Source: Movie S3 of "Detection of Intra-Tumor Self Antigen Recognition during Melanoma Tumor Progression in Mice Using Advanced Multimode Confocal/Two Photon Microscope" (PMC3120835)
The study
The authors transfer small numbers of naive CD8+ T cells into mice bearing B16 melanoma and combine ex vivo analysis with two-photon imaging of the tumour in living, anaesthetised mice, to ask how T cells behave inside a growing tumour without therapy. Pmel-1 T cells carry a receptor for gp100, a self antigen of melanoma cells.

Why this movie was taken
It gives close-up views of Pmel-1 T cells in a tumour. GFP-labelled Pmel-1 T cells are shown in red and YFP-expressing B16 tumour cells in green (both false colours); blue lines and points are computed T cell tracks. The two panels are 3D volume views of two regions of one larger mosaic recording. The authors added white and black arrows to point out particular T cells. In this study tumours were usually imaged 7-8 days after transfer (tumour day 10-11). Frames are 115 s apart; the printed clock runs from 1 min 55 s to 53 min 40 s. The scale label is not clearly legible.

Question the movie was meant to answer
How do Pmel-1 T cells move within the tumour, and how do they behave relative to tumour cells over time?

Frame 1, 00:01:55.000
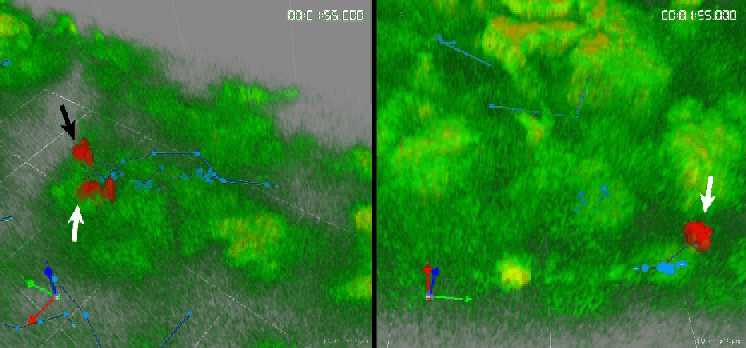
A growing melanoma is being searched by a few CD8+ T cells. The YFP-expressing B16 cells make the gp100 self antigen, and a Pmel-1 T cell can recognise its peptide where MHC class I presents it. B16 cells usually display little MHC I unless interferon-γ raises it, so being next to a tumour cell does not guarantee recognition. In other tissues, T cells crawl by actin-driven amoeboid motion, and strong receptor signalling raises calcium, halts them and rounds them up against the target. Migration versus arrest is therefore a readout of what these cells meet, though dense tissue can also stall them.

At the start, T cells are sparse within packed tumour. In one region, a compact T cell lies near an elongated, irregular one, possibly two touching cells, at the edge of a tumour cell cluster. In the other, a single rounded T cell sits beside bright tumour cells, which fits arrest or a pause. One frame cannot show movement, but the computed tracks, apparently drawn for the recording as a whole, include long, extended paths and tight knots, suggesting both travel and confinement. Contact is uncertain in these volume views, and nothing yet indicates killing.

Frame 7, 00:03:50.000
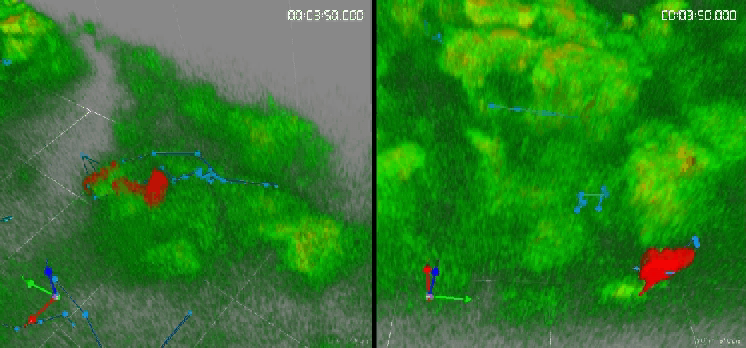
The T cells are remodelling and one has probably crawled within two minutes. In the cluster-edge region the whole tumour shifts together, and the lower, white-arrowed T cell shifts by the same amount, so it stays in place while stretching into a compact body with a trailing strand. The upper, black-arrowed T cell does not share that shift. It is probably the thin, curved form now bending around tumour signal beside its neighbour, which would mean it moved more than one body length relative to the tissue. They were clearly separate at the start, so two touching cells fits better than one stretched cell.

Beside the bright tumour cells of the other region, the single rounded T cell has spread into an angular body with a tapering process, so its roundness was at most a brief pause. Actin-driven protrusion and myosin contraction probably produce this; whether the taper leads or trails cannot be told from one step. Its displacement matches the tumour's and is largely tissue drift.

A second, mixed T cell and tumour signal appears on the far flank of the same bright tumour cell. It could be another T cell partly hidden by YFP, or bleed-through. No killing is shown.

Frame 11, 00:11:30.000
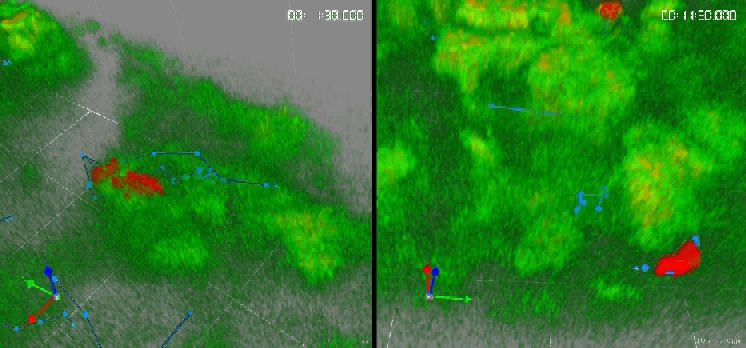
The T cells keep changing shape but make little headway, behaving more like confined probing than migration or rounded arrest. Beneath the bright tumour cells, the single T cell withdraws its tapering process within one 115 s step, extends into a long, saddle-shaped body by about 9:35, then shortens again toward the side it never left. Repeated actin-driven extension without lasting release of the other end would produce this. Weak or intermittent gp100 recognition, adhesion, or physical crowding could each hold it there; the movie cannot separate them.

On the opposite flank of the same tumour cell, the mixed T cell signal keeps its place through 7:40 while the tumour holds still, then weakens. A second T cell lying against or behind that tumour cell would fit, though YFP bleed-through is not excluded.

At the other cluster's edge, the two neighbouring T cells draw apart visibly around 7:40 and later lie close together again. Both remain local.

At 11:30 a compact T cell is visible farther up among the tumour cells. One frame cannot tell whether it crawled there or was brought into view by a depth change. Nothing here shows tumour cell death.

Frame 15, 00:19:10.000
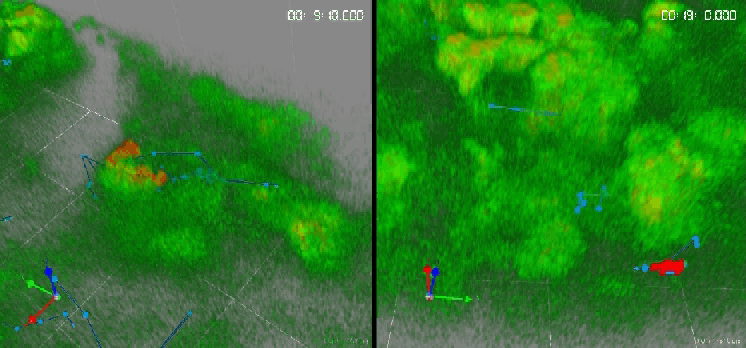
The T cells stay local for another eight minutes, still changing shape, which fits confined probing better than sustained migration or a stable rounded arrest. Beneath the bright tumour cells, the single T cell broadens at 13:25, nearly vanishes at 15:20, then reappears at 17:15 as a low, narrow body, with a gap from the tumour cell above that persists at 19:10. Retraction of its upper extension could produce this, suggesting any contact there was transient. However, the T cells at the other cluster also shift and mix more with tumour signal at 15:20, so a depth shift probably contributes, and the brief loss is not evidence of death. The mixed T cell signal on that tumour cell's opposite flank also sinks to the level of ordinary tumour signal, so nothing can be said about that possible second cell.

The two T cells at the cluster edge remain neighbours, and by 19:10 they arch around tumour signal, perhaps bending around a cell or held by adhesion or weak recognition.

The T cell seen higher among the tumour cells at 11:30 is gone by 13:25, and a faint T cell signal nearby at 15:20 is just as brief. Crossing cells or small depth changes would explain both. No killing is visible.

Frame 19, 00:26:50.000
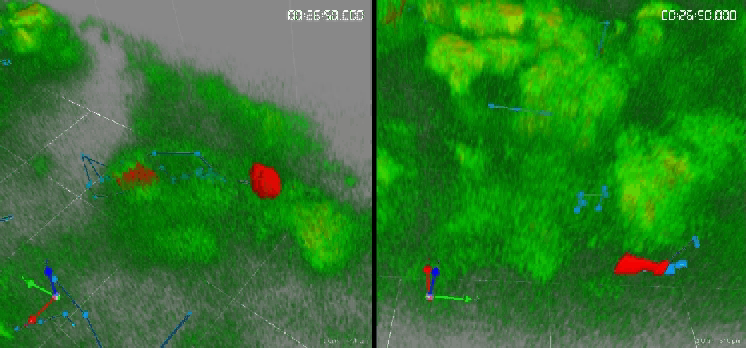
One of the two T cells at the cluster edge switches from local probing to migration while its neighbour stays. By 21:05 the pair has separated. The upper cell then advances at every 115 s step, following a computed track, and covers about four body lengths by 26:50, roughly one per step. The tumour and the other T cell barely shift, so this is active crawling, not drift. The earlier confinement was therefore temporary for this cell, so any adhesion or gp100 recognition there did not hold it. The cell elongates at 24:55, then becomes compact near another bright tumour cell, which could be a pause, a new encounter or an end-on view.

The neighbour stays within tumour signal and dims, perhaps engaged, trapped or sinking deeper. Elsewhere, the single T cell extends toward the tumour cell above at 24:55, withdraws by 26:50 and lengthens sideways, with part of its shift shared by the tissue. No killing is visible.

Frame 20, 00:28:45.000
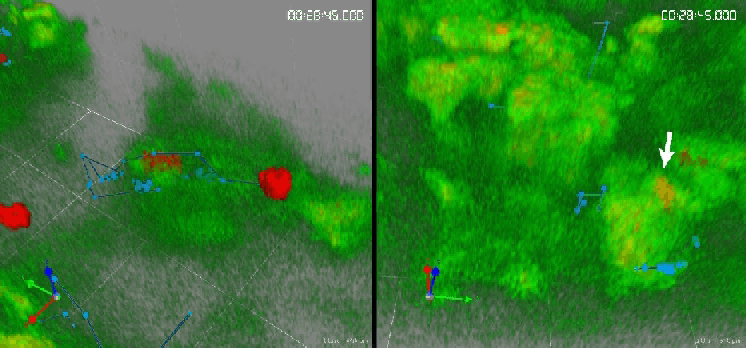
The migrating T cell has slowed sharply after its run: it stays compact beside the bright tumour cell, and its small step is about the size of the tumour's own shift. A pause on contact with tumour cells or their matrix would fit, as would gp100 recognition, but one interval cannot show arrest. Its former neighbour remains dim within tumour signal and is displaced with the tumour.

In the other region, the tissue itself jumps by about a T cell's width, and the single T cell disappears from beneath the bright tumour cell. At the same time an arrowed T cell signal brightens on that tumour cell's opposite flank. Allowing for the tissue's movement, this is the flank where mixed T cell signal was visible at 3:50–7:40, when the single T cell was also in view. The arrowed cell is therefore probably a different cell uncovered by a depth shift, not the single T cell relocated, and it may have stayed against this tumour cell throughout. Its identity while hidden cannot be proved.

Another dim T cell signal lies nearby, and another T cell appears beside the first cluster, which the same tissue shift could also explain. The overlapping signals suggest close apposition but do not establish contact, entry into a tumour cell or killing.

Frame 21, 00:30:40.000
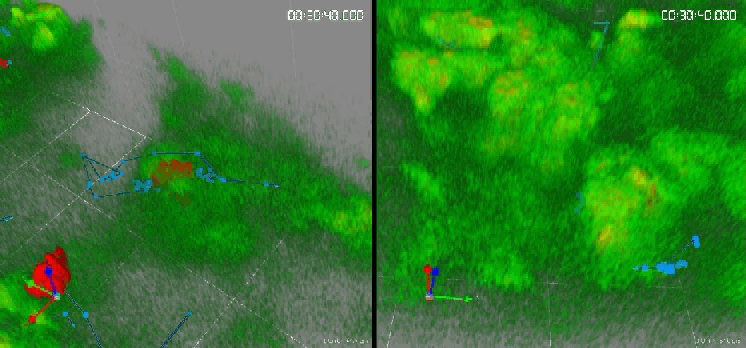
The pause I suggested for the migrating T cell can no longer be read as arrest. The cell is missing from beside the bright tumour cell, and its track ends about where it was last seen. It may have crawled out of the displayed depth, so the slowing could partly have been a turn along the viewing axis; a tissue shift could also have hidden it. Its former neighbour remains within tumour signal and shifts only slightly, so it is still confined.

Near the lower tumour cluster, a large, irregular T cell appears as the compact one at the margin vanishes. One cell crawling about two body lengths and spreading would explain this, but two different cells remain possible.

In the other region, the arrowed T cell's signal becomes dimmer and patchy while shifting broadly with the tumour cells. Close apposition or partial burial would fit, but overlap in depth could too. The fading signal does not show death, and no tumour cell is visibly killed.

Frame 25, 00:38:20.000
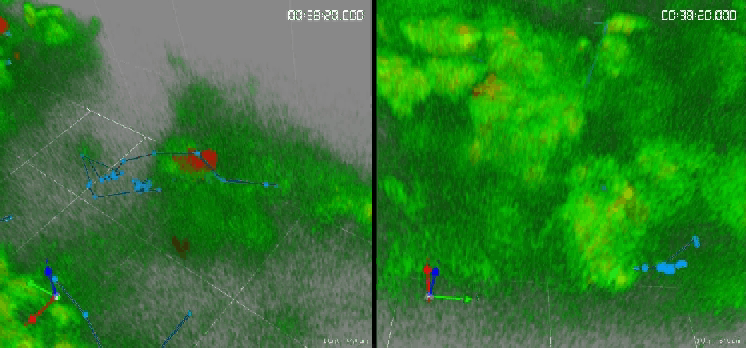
A second T cell is migrating steadily while the one embedded in the tumour stays local. Near the lower cluster, the large, irregular T cell moves about one body length by 32:35 and is out of view at 34:30. A similarly lobed cell appears at 36:25 about two body lengths farther along. The computed track leaves and re-enters the view between these points, so this is probably one cell keeping about one body length per 115 s step, which also favours the one-cell reading at 30:40. Sparse tumour signal along its visible route may mean fewer targets or less crowding. By 38:20 it is gone; a dim T cell nearby could be the same cell, deeper.

The confined T cell becomes clearer, extends a lobe at 36:25, then compacts around it. Surrounding tumour makes much of the same shift, so it is actively probing with little independent travel.

In the other region, the arrowed cell's signal stays on the same flank of its tumour cell and drifts with it, but it is so mixed with tumour signal that its outline is ambiguous. A patch appears between upper tumour cells at 38:20, perhaps a T cell arriving or a depth change. No killing is visible.

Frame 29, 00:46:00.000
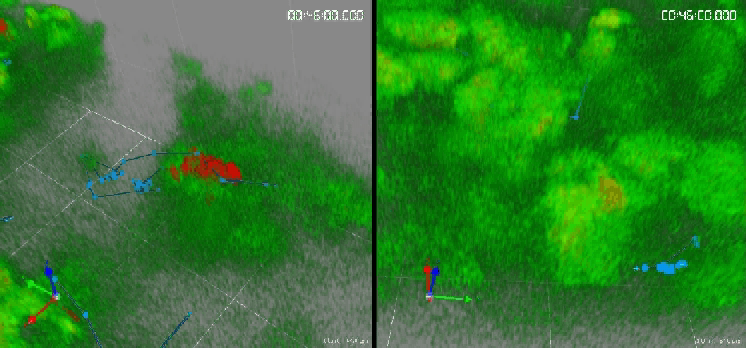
The confined T cell is still held inside the tumour but keeps reshaping. It broadens from 38:20 to 42:10, narrows at 44:05 as tumour signal brightens over its end nearer the cluster edge, and by 46:00 is a long, irregular body about a quarter longer than at 42:10. That near end is back where it was, while the other end lies deeper in tumour signal. Part of the narrowing may be burial, and part of the far end's advance is tissue drift, so net crawling is small. Actin-driven extension with one end anchored, or squeezing between tumour cells, would look like this; weak gp100 recognition could add adhesion, but a rounded, stable arrest is not seen.

The dim T cell below it fades out, so its link to the earlier migrant stays unproven.

In the other region, the patch between upper tumour cells fades by 40:15, but T cell signal reappears along the underside of a neighbouring upper tumour cell at 44:05 and remains at 46:00. On the flank where the arrow pointed at 28:45, two small T cell patches at 42:10 become one compact patch at 44:05, then a broader, more mixed one at 46:00, while drifting with the tumour cell. A closely apposed T cell rising through overlying YFP fits. The tumour cell remains intact.

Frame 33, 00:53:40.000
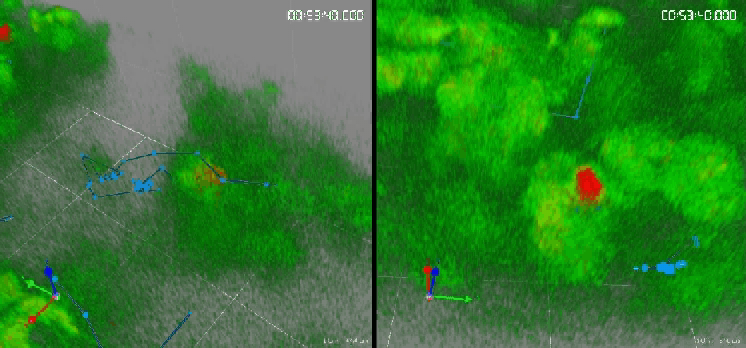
A T cell now sits compact against a tumour cell and travels with it, the closest this movie comes to a stable engagement. The patch on the flank arrowed at 28:45 sharpens from 47:55, becomes a curved streak at 49:50, then a rounded, bright body by 53:40. This makes YFP bleed-through unlikely as its main source. The brightening probably reflects the cell emerging from behind tumour signal. Its shift matches the tumour cell's, as it has since 28:45 and, if the faint early signal was the same cell, since 3:50. A contact of about 25 minutes, perhaps longer, is therefore likely, although the cell was often half hidden. Adhesion, gp100 recognition or crowding could hold it. The tumour cell stays intact.

Elsewhere in that region, T cell signal along the underside of an upper tumour cell lasts until 49:50 and is gone by 51:45, a briefer or more deeply hidden visit.

In the other region, the stretched T cell shortens by 47:55, then dims and breaks into patches as tumour signal brightens over it, leaving a faint overlap. Retraction followed by burial behind a tumour cell, or a depth shift, fits better than death.

Over the recording, these T cells range from crawling at about one body length per step to prolonged local probing, with no visible killing.

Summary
A growing B16 melanoma is searched by sparse Pmel-1 T cells, whose receptor can recognise gp100 peptide where tumour cells present it on MHC class I. In this movie the T cells switch between local probing and crawling. One T cell probably crawls to a neighbour at a tumour cluster's edge within the first two minutes. Until about 19:10, these two and a single T cell beneath a bright tumour cell in the other region then change shape repeatedly but travel little. Between 19:10 and 26:50, one neighbour crawls about four body lengths while the other stays. The crawler is compact beside a bright tumour cell at 28:45 and out of view by 30:40. Another T cell, probably one individual, moves at a similar pace, about one body length per 115 s step, between 30:40 and 36:25. The remaining neighbour stretches and contracts within tumour signal, drifting with the tissue, and is nearly hidden by 53:40. In the other region, a T cell signal arrowed at 28:45 keeps to one flank of a tumour cell, drifting with it, and becomes a compact body by 53:40; a fainter signal was already there at 3:50–7:40. No tumour cell is visibly killed.

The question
The movie answers this partly. Pmel-1 T cells do not share one behaviour: some crawl (19:10–26:50, 30:40–36:25), while others stay near tumour cells for many minutes, still reshaping (3:50–19:10 in both regions; 28:45–46:00 for the remaining neighbour). One cell changes from confinement to migration. The longest apparent attachment is the flank cell, about 25 minutes from 28:45 to 53:40 and possibly most of the recording, but tumour signal hides much of it, so continuity is inferred. The single T cell beneath that tumour cell is probably a different cell, because both signals are visible at 3:50–7:40. It is lost when the tissue shifts at 28:45. The movie does not show that any contact is antigen-driven. Tissue drift, volume overlap and few cells limit the answer. It has no antigen-irrelevant T cells; companion movies of the study add OT-1 cells for that comparison.

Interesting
1. Neighbouring T cells diverge: one leaves after 19:10 while the other remains. They may differ in gp100 signalling, adhesion or crowding. I am confident of the divergence, not its cause. Imaging a calcium reporter in Pmel-1 cells, alongside co-transferred T cells of irrelevant specificity, would test it.

2. Most confined T cells keep reshaping, unlike a stable rounded arrest; only the flank cell ends compact. Weak, intermittent recognition could explain this, since B16 cells show negligible MHC class I at steady state [PMC10138588], or the cells could be physically trapped. I am confident of the reshaping and unsure of the reason. Raising MHC I with interferon-γ, or comparing with B16 lacking gp100 or MHC I, should lengthen or abolish contacts if recognition matters.

3. The second crawling T cell crosses a region of sparse tumour signal. Stroma, collagen or a vessel border might guide it, or it may simply meet fewer obstacles. Other work does not agree: in one mouse melanoma, T cells moved faster in the collagen-rich periphery than in the core [PMC7387409], while in human lung and ovarian tumour slices they moved faster inside tumour islets than in stroma [PMC4600956]. Confidence is low, with one probable cell. Imaging collagen by second-harmonic generation together with labelled vessels, with drift-corrected tracking of many T cells, would test whether speed depends on these structures.

